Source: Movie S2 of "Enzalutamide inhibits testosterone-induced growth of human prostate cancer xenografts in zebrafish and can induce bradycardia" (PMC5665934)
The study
The authors graft human prostate cancer cells into zebrafish embryos, add testosterone and/or the androgen-receptor blocker enzalutamide to the water, and measure tumour cell numbers. Separately, in embryos without grafts, they test how enzalutamide, alone or with the potassium-channel blocker terfenadine, affects survival and the heart.

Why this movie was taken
It is one of three heart recordings (vehicle control, 13 µM enzalutamide, 15 µM terfenadine). This one shows a single living Tg(myl7::eGFP)/casper embryo after 24 h in 13 µM enzalutamide. The caption calls it a 72 h post-fertilization embryo; the methods start treatment at 72 h, so its exact age is unclear. Green is eGFP driven by the heart-muscle promoter myl7, used to see the heart; casper fish are transparent. Single panel, inverted fluorescence microscope, opening with a text card. Images were taken every 200 ms; the movie plays at 25 frames/s, stated as about 0.3x actual speed, so many frames are repeats. No clock or scale is known.

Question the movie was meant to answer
How does the heart beat, in rate and rhythm, after 24 h in this drug?

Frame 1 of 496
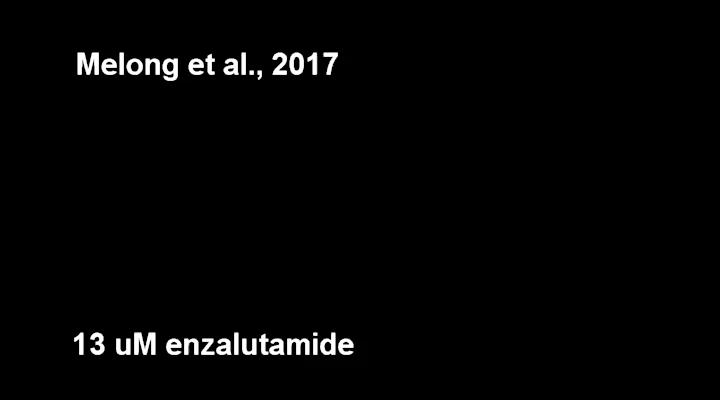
The zebrafish embryo at about three to four days has a two-chambered heart working in series. Pacemaker cells at the venous inflow start each beat, and the impulse crosses the atrium, slows at the atrioventricular canal so that the atrium can empty, then sweeps the ventricle, which ejects blood into the outflow tract. In each heart muscle cell, depolarization lets calcium in and drives contraction, and potassium currents, including the ERG-type current, then repolarize it. In other zebrafish work, the ERG blocker terfenadine slows the heart and makes the ventricle miss every second atrial beat (PMC8533351); it is probably the comparison drug here for that reason.

The myl7 promoter marks muscle of both chambers with eGFP, so wall motion reports contraction, not voltage or calcium. The test is whether 24 h in 13 µM enzalutamide disturbs rate, rhythm or the one-to-one coupling of atrium and ventricle. A healthy heart at this age beats about three to four times a second at 28 °C (PMC7005164, PMC8533351). Images truly 200 ms apart would catch fewer than two per beat, so the real sampling has to be judged from the heart itself.

The heart's state is still unknown: this frame is only a title card naming the treatment, with no tissue in view.

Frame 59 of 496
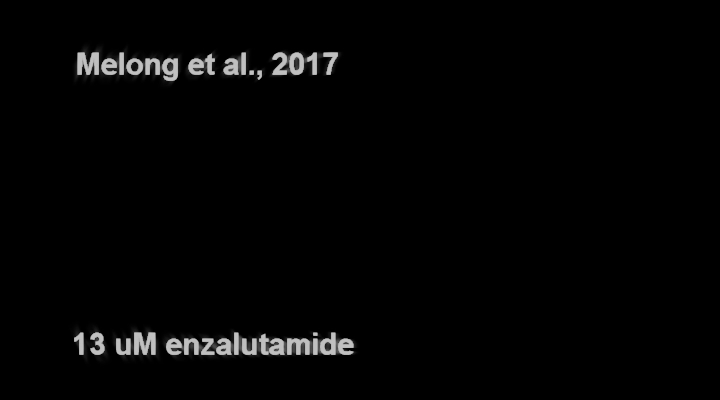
The embryo's heart is still out of view, so this interval tells us nothing about its rate, rhythm or the coupling of atrium to ventricle after 24 h in enzalutamide. Only the title card is present, and it is beginning to fade; the dark field is not a silent heart or a loss of myl7-driven eGFP, because no tissue has been shown yet.

When the heart appears, the first things to establish are whether both chambers contract and whether each atrial contraction is followed by a ventricular one. If enzalutamide spares the repolarizing potassium currents at this dose, the two chambers should alternate regularly. A ventricle that fails to answer every second atrial beat would instead suggest slowed repolarization or failed conduction at the atrioventricular canal; under terfenadine, the ventricle stays contracted through the missed beat, as if still refractory (PMC8533351). Both outcomes remain open.

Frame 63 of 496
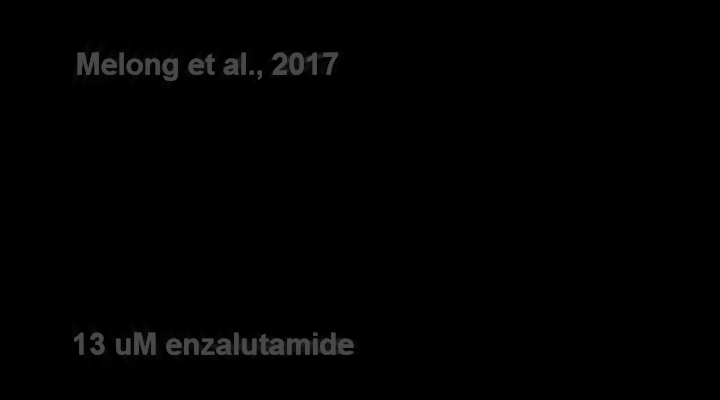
The embryo's heart has still not come into view, so nothing can yet be said about how its muscle behaves after 24 h in enzalutamide; only the title card fades further, and no myl7-driven eGFP is present in either chamber's place. The steady dimming belongs to the card and carries no information about the reporter or about heart muscle survival.

Rate, rhythm and atrium-to-ventricle coupling all remain untested. Because this is one embryo seen at one time after treatment, with no recording of the same heart before the drug, even a clear rhythm will have to be judged against the separate vehicle and terfenadine recordings.

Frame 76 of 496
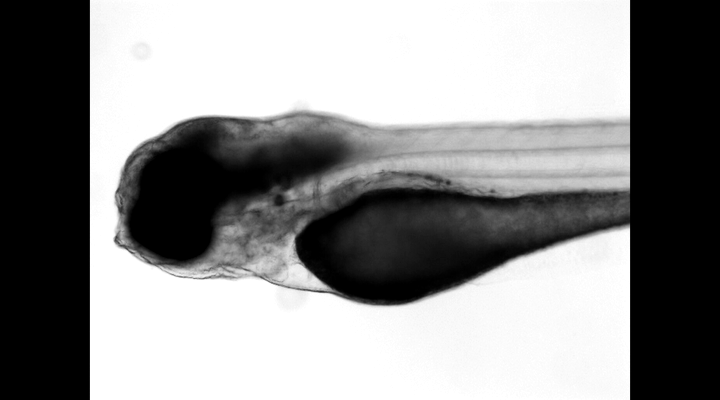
The embryo is now in view after 24 h in enzalutamide, with a straight trunk and notochord and a large yolk, but its brain is abnormally opaque. The dark mass runs from the eye back through the midbrain and hindbrain and hides most of the ear, whereas the vehicle embryo's brain is translucent behind a single round eye. The trunk transmits light about equally in both, so exposure does not explain it. Dying brain tissue is a plausible cause, since dead cells scatter light, but a rolled head with the far eye showing could add to the dark area in front.

The heart lies under the throat, between the eye and the front of the yolk, where mottled tissue borders a pale, fluid-filled pericardial space. When a failing embryonic heart lets fluid collect, the sac usually balloons. Here it bulges only modestly; the space looks roomier than in the vehicle embryo, so a mild effusion is possible.

Contrast comes from transmitted light, not eGFP, so contraction must be read from shifting chamber edges and blood. The eye is dark because casper fish keep their retinal pigment. A single view cannot establish beating.

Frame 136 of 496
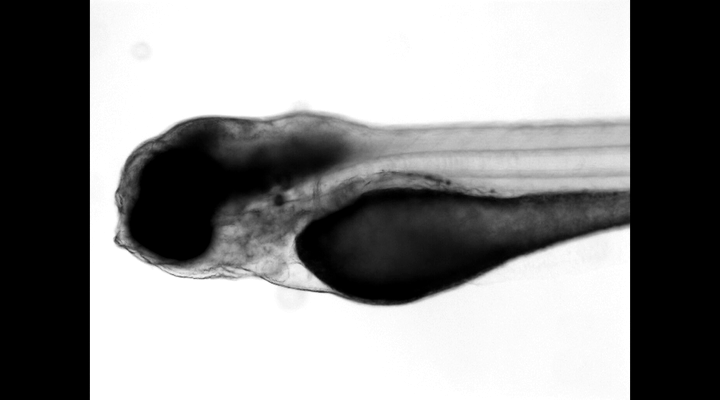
The heart empties and refills once in this interval after 24 h in enzalutamide. Heart tissue between the jaw and the yolk changes shape while the eye, trunk and yolk stay still, so this is local muscle work and not a body twitch. The ventricle begins nearly full, pushing a thin curved wall into the pericardial space. It draws up toward the throat as it ejects, then stays drawn up and almost motionless for about half of the interval. At the end it swells abruptly into a rounded, mottled chamber, which fits a delayed filling by the atrium.

The muscle therefore still contracts and accepts blood again, which requires calcium clearance and repolarization. The long still phase could be a ventricle waiting for the next atrial beat, or one slow to relax; wall shape alone cannot say. The pericardial sac keeps the same outline.

Twelve distinct images cover this interval, about 0.7 s at the stated speed, or one every 60 ms. They follow the motion smoothly and show only one filling, so a second beat did not slip between them. The atrium is not resolved well enough here to test one-to-one coupling.

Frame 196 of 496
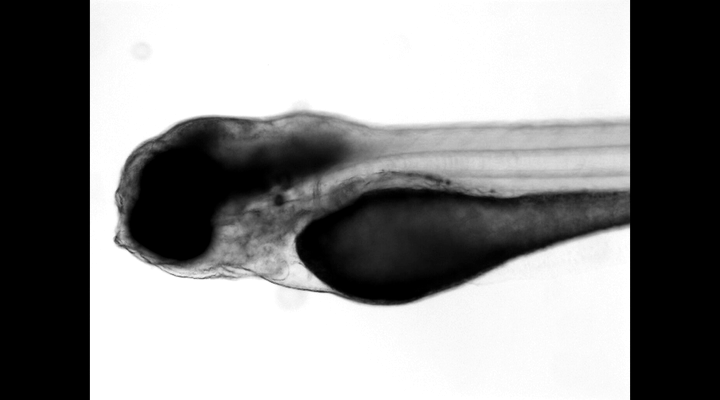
The ventricle completes one further beat, with the same order as before: ejection, a long still phase, then sudden refilling. From its rounded state the tissue draws up toward the throat over three or four images, about 0.2 s, and stays drawn up with little movement for roughly 0.4 s. It then fills within one or two images, again bulging into the pericardial space with mottled contents, probably blood delivered by the atrium.

The two fillings begin 13 distinct images apart, about 0.78 s at the stated speed, which gives roughly 77 beats per minute. The smooth sequence of shapes between them rules out two ordinary beats. The vehicle embryo fills about every five images, near 190 per minute on the same scale, close to the published rate of about 200 per minute at 28 °C (PMC7005164), so the stated speed is believable. This heart is therefore beating at less than half the vehicle rate.

Slow firing of the pacemaker would produce such waiting between beats. So could prolonged repolarization, if atrial beats were going unanswered; the atrium cannot be separated well enough here to decide. The pericardial sac and yolk hold their outlines, with no sign of swelling.

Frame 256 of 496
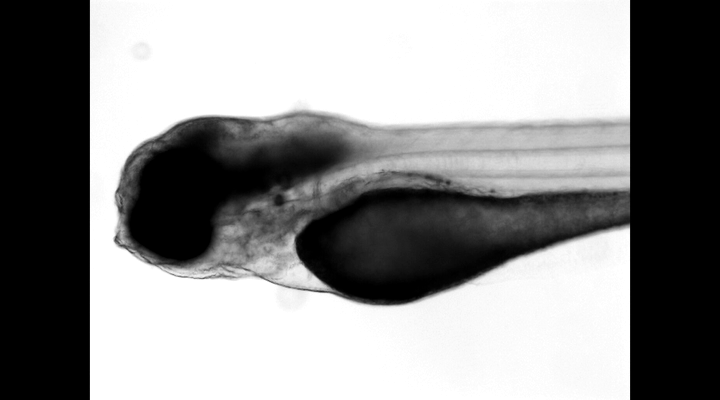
The ventricle ejects and then waits, still unfilled, at the end of this interval. Its rounded, blood-mottled chamber pushes into the pericardial space at first, then loses its lower outline as the wall draws up toward the throat, leaving clearer fluid beneath it. This fits systole: calcium entering the muscle cells shortens them and drives blood into the outflow tract, although the outflow itself is not visible.

The ventricle then stays drawn up for about 0.5 s at the stated speed, through eight or nine distinct images that hardly differ. No partial refill occurs within them. The same still phase occupied the last two cycles, so it is a regular part of this heart's beat. Only about 0.7 s has passed since the last filling began, slightly less than the previous full cycle, so no beat has been missed.

A ventricle that stays small could still be contracted, through prolonged repolarization, or could be relaxed but unfilled because no atrial beat has yet arrived. Wall position cannot separate these. Atrial timing remains unresolved, and the pericardial sac shows no swelling.

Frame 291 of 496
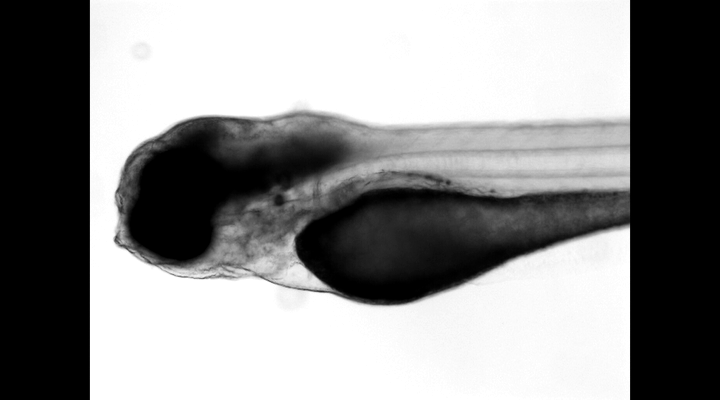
The ventricle refills on time and ejects again, so the drawn-up state at the end of the last interval was neither arrest nor a missed beat. Its rounded, mottled outline returns abruptly in the pericardial space, then fades over three or four images as the tissue draws up toward the throat, and the next still phase begins.

This filling starts about 0.78 s after the previous one at the stated speed, the same 13-image interval that separated the two before it. The ventricle is therefore regular across these beats, to within about one image or 60 ms, and slow: near 77 per minute. The two drawn-up states that bound this interval belong to different cycles, one at the end of its wait and one soon after ejection, so their spacing is not a beat period.

Regular filling argues against erratic dropped beats. It does not yet separate a slow pacemaker from a fixed two-to-one block, in which a faster atrium would drive the ventricle only every second time. Because filling comes so late and so suddenly, the ventricle probably depends on the atrial contraction to fill it, but the atrium still cannot be followed separately. The pericardial sac is unchanged.

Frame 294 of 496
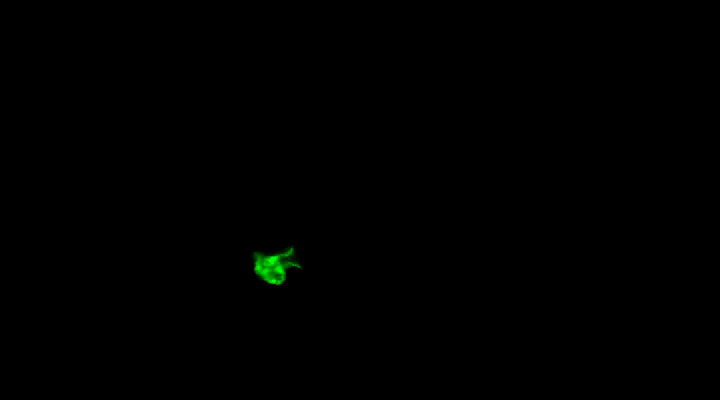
The heart muscle can now be seen directly: after 24 h in enzalutamide it still carries myl7-driven eGFP, so the view set aside earlier becomes useful again. The movie has cut from transmitted light to fluorescence, so this is not a step in the heartbeat and the earlier cycles cannot be joined to it.

The brighter, compact, rounded body under the throat is probably the ventricle, whose wall is thicker than the atrium's. Its patchy signal fits an uneven wall, perhaps early muscle ridges (trabeculae), which form at about this age. The mottling I assigned to blood may therefore be partly muscle. Two thin strands diverge toward the yolk and probably mark the edges of the thin-walled atrium, with little signal between them.

Because eGFP is long-lived, its presence shows muscle identity and survival, not normal excitation. One view cannot fix the contraction phase, but atrial and ventricular motion may now be separable, allowing coupling to be tested.

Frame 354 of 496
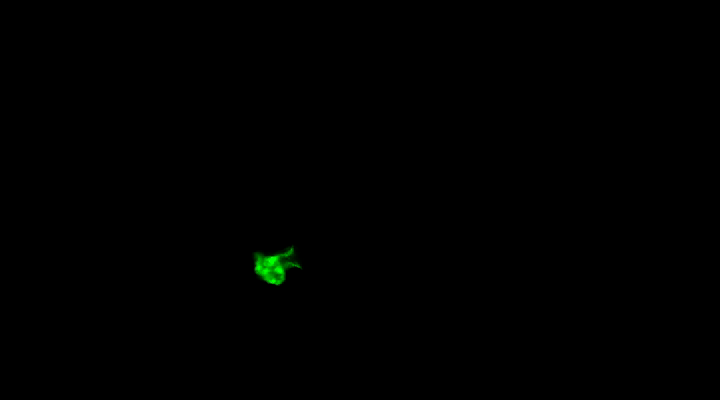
The atrium and ventricle contract in sequence within one slow beat after 24 h in enzalutamide. The ventricle starts rounded around a paler cavity, becomes compact and bright as it ejects, then broadens slightly. Meanwhile the atrial edges separate, as a thin wall stretching with venous blood would. Both chambers then barely move for about half of the beat, apart from slight further atrial spreading. Next the free ends of the atrium thicken and draw inward, the ventricle lengthens and its eGFP dims around an enlarged cavity, and it begins to shorten again about 0.1 s after the atrium started.

The atrial identification is now well supported, because its contraction comes just before ventricular filling and systole. The atrium is quiet throughout the pause, in images frequent enough to show its contraction in two or three consecutive views. A hidden, unanswered atrial beat is therefore unlikely, which argues against two-to-one block and for slow initiation of each beat.

During the pause the ventricle holds a shape between compact and full. Relaxed muscle awaiting the atrial push would look like this, but so might incomplete relaxation. The interval holds 12 distinct images, about 0.7 s at the stated speed, and one ejection.

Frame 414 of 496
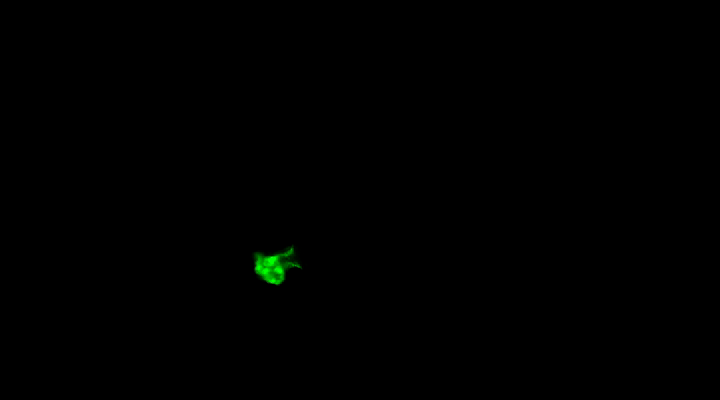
The heart repeats the same slow cycle, with one atrial contraction and one ventricular response in order. The ventricle starts already shortening, becomes compact and bright as the atrial edges spread, then partly broadens and dims a little as its muscle relaxes. It stays that way beside a wide, quiet atrium for about half of the beat. The atrium then contracts, its free ends thickening and moving in. The ventricle lengthens, with its strongest eGFP dimming as the wall stretches around blood, and begins the next ejection.

The two atrial contractions begin about 0.72 s apart at the stated speed, or 12 distinct images, near 83 per minute. The images follow the motion step by step, so this is one slow beat and not several fast ones caught at shifting phases. The vehicle heart beats about every five images, near 200 per minute on the same scale, and its chambers are never still for long. The slowing therefore comes mainly from the added pause between beats.

No atrial contraction falls within the pause, so the ventricle is not ignoring alternate impulses here. A slow pacemaker is the simplest reading, although motion cannot exclude excitation too weak to move the atrial wall.

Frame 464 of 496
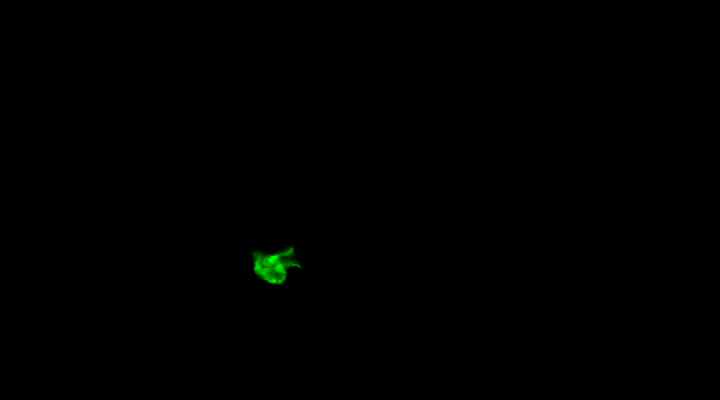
The heart goes through another complete cycle, so atrial contraction and ventricular ejection have stayed paired after 24 h in enzalutamide. The ventricle first becomes compact and bright as its muscle bunches up, while the atrial edges spread around faint eGFP, which fits ventricular systole with venous blood entering the atrium. The ventricle then broadens part of the way and both chambers rest. Late in the interval the atrium contracts, and by the end its edges are thicker and closer together beside a rounder ventricle with a bright rim around a dimmer cavity. That captures the atrium filling the ventricle.

This atrial contraction starts about 0.66 s after the last, at the stated speed, near 91 per minute. It is one image shorter than the cycle before, so the difference is at the limit of sampling and no irregularity can be claimed. Together the two cycles give about 87 per minute.

The previous atrial contraction is followed by the ejection seen here, and no further atrial beat occurs during the rest. One-to-one mechanical coupling is therefore supported for these beats, at a rate less than half that of the vehicle heart.

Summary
The embryonic heart is two pumps in series: the atrium fills the ventricle, which ejects blood into the outflow tract. Calcium entry drives each contraction; calcium clearance and potassium-driven repolarization allow relaxation.

After the title card, transmitted light (frames 76–293) shows a straight-bodied embryo with an unusually opaque brain and a modest pericardial space. The ventricle ejects, stays drawn up and still, then fills suddenly. Fillings begin at frames 131, 196 and 261, about 0.78 s apart at the stated 0.3x speed.

From frame 294, myl7-driven eGFP shows both chambers. The ventricle ejects, partly broadens, and both chambers rest for about half of the beat. Then the atrium contracts, the ventricle fills, and it ejects again. Atrial contractions begin at frames 344, 404 and 459, about 0.72 and 0.66 s apart, and each is followed by ventricular filling and ejection.

A new image appears every five frames, 60 ms at 0.3x speed. A 200 ms image interval would instead mean real-time playback, and the vehicle heart would then beat only about once a second. At 0.3x it beats near 190–200 per minute, close to published rates (PMC7005164), so 0.3x is probably right.

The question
Largely answered for this embryo. After 24 h in 13 µM enzalutamide the heart beats slowly, about 77 per minute in transmitted light and 87 per minute in fluorescence, against about 190–200 in the vehicle embryo. In distinct images per beat, which needs no time scale if the recordings were sampled alike, this is about 13 and 11.5 against 5. The rhythm is regular to within one image over these few beats, with no arrest or quivering. Each atrial contraction seen in fluorescence is answered by the ventricle, and none occurs during the pauses, so two-to-one block is unlikely there.

One embryo per treatment cannot prove that the drug caused the slowing; temperature, anaesthesia or general sickness could contribute. The two sections of the terfenadine recording give different beat intervals, so it is a poor rate reference. Longer irregularities could be missed.

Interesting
1. The slow beat contains a long pause with a quiet atrium and a partly filled ventricle (frames 314–339, 374–399, 434–454); the vehicle heart has no such pause. Slow pacemaker firing is the simplest cause, but prolonged repolarization or weak excitation could contribute. Confidence is high for the pause, low for the cause. Voltage imaging of sinoatrial, atrial and ventricular cells, before and after drug washout, would separate them.

2. The midbrain and hindbrain are opaque (frames 76–293), while both other embryos have translucent brains and all three trunks transmit light similarly. This could mean brain cell death, perhaps making the slow heart part of wider toxicity; a rolled head could add some darkness. Confidence is high for the opacity, low for the cause. Acridine orange or TUNEL staining in several embryos, with heart rate scored in each, would test it.

3. The ventricle's eGFP brightens as it shortens and dims most when the atrium fills it (frames 344–359, 404–419, 459–474). Packed and stretched muscle would do this, as could motion through focus; some bright patches are clipped. The vehicle ventricle does the same, so it is probably ordinary wall mechanics. Confidence is moderate. Fast three-dimensional imaging with a calcium indicator would show whether contraction itself is weakened.

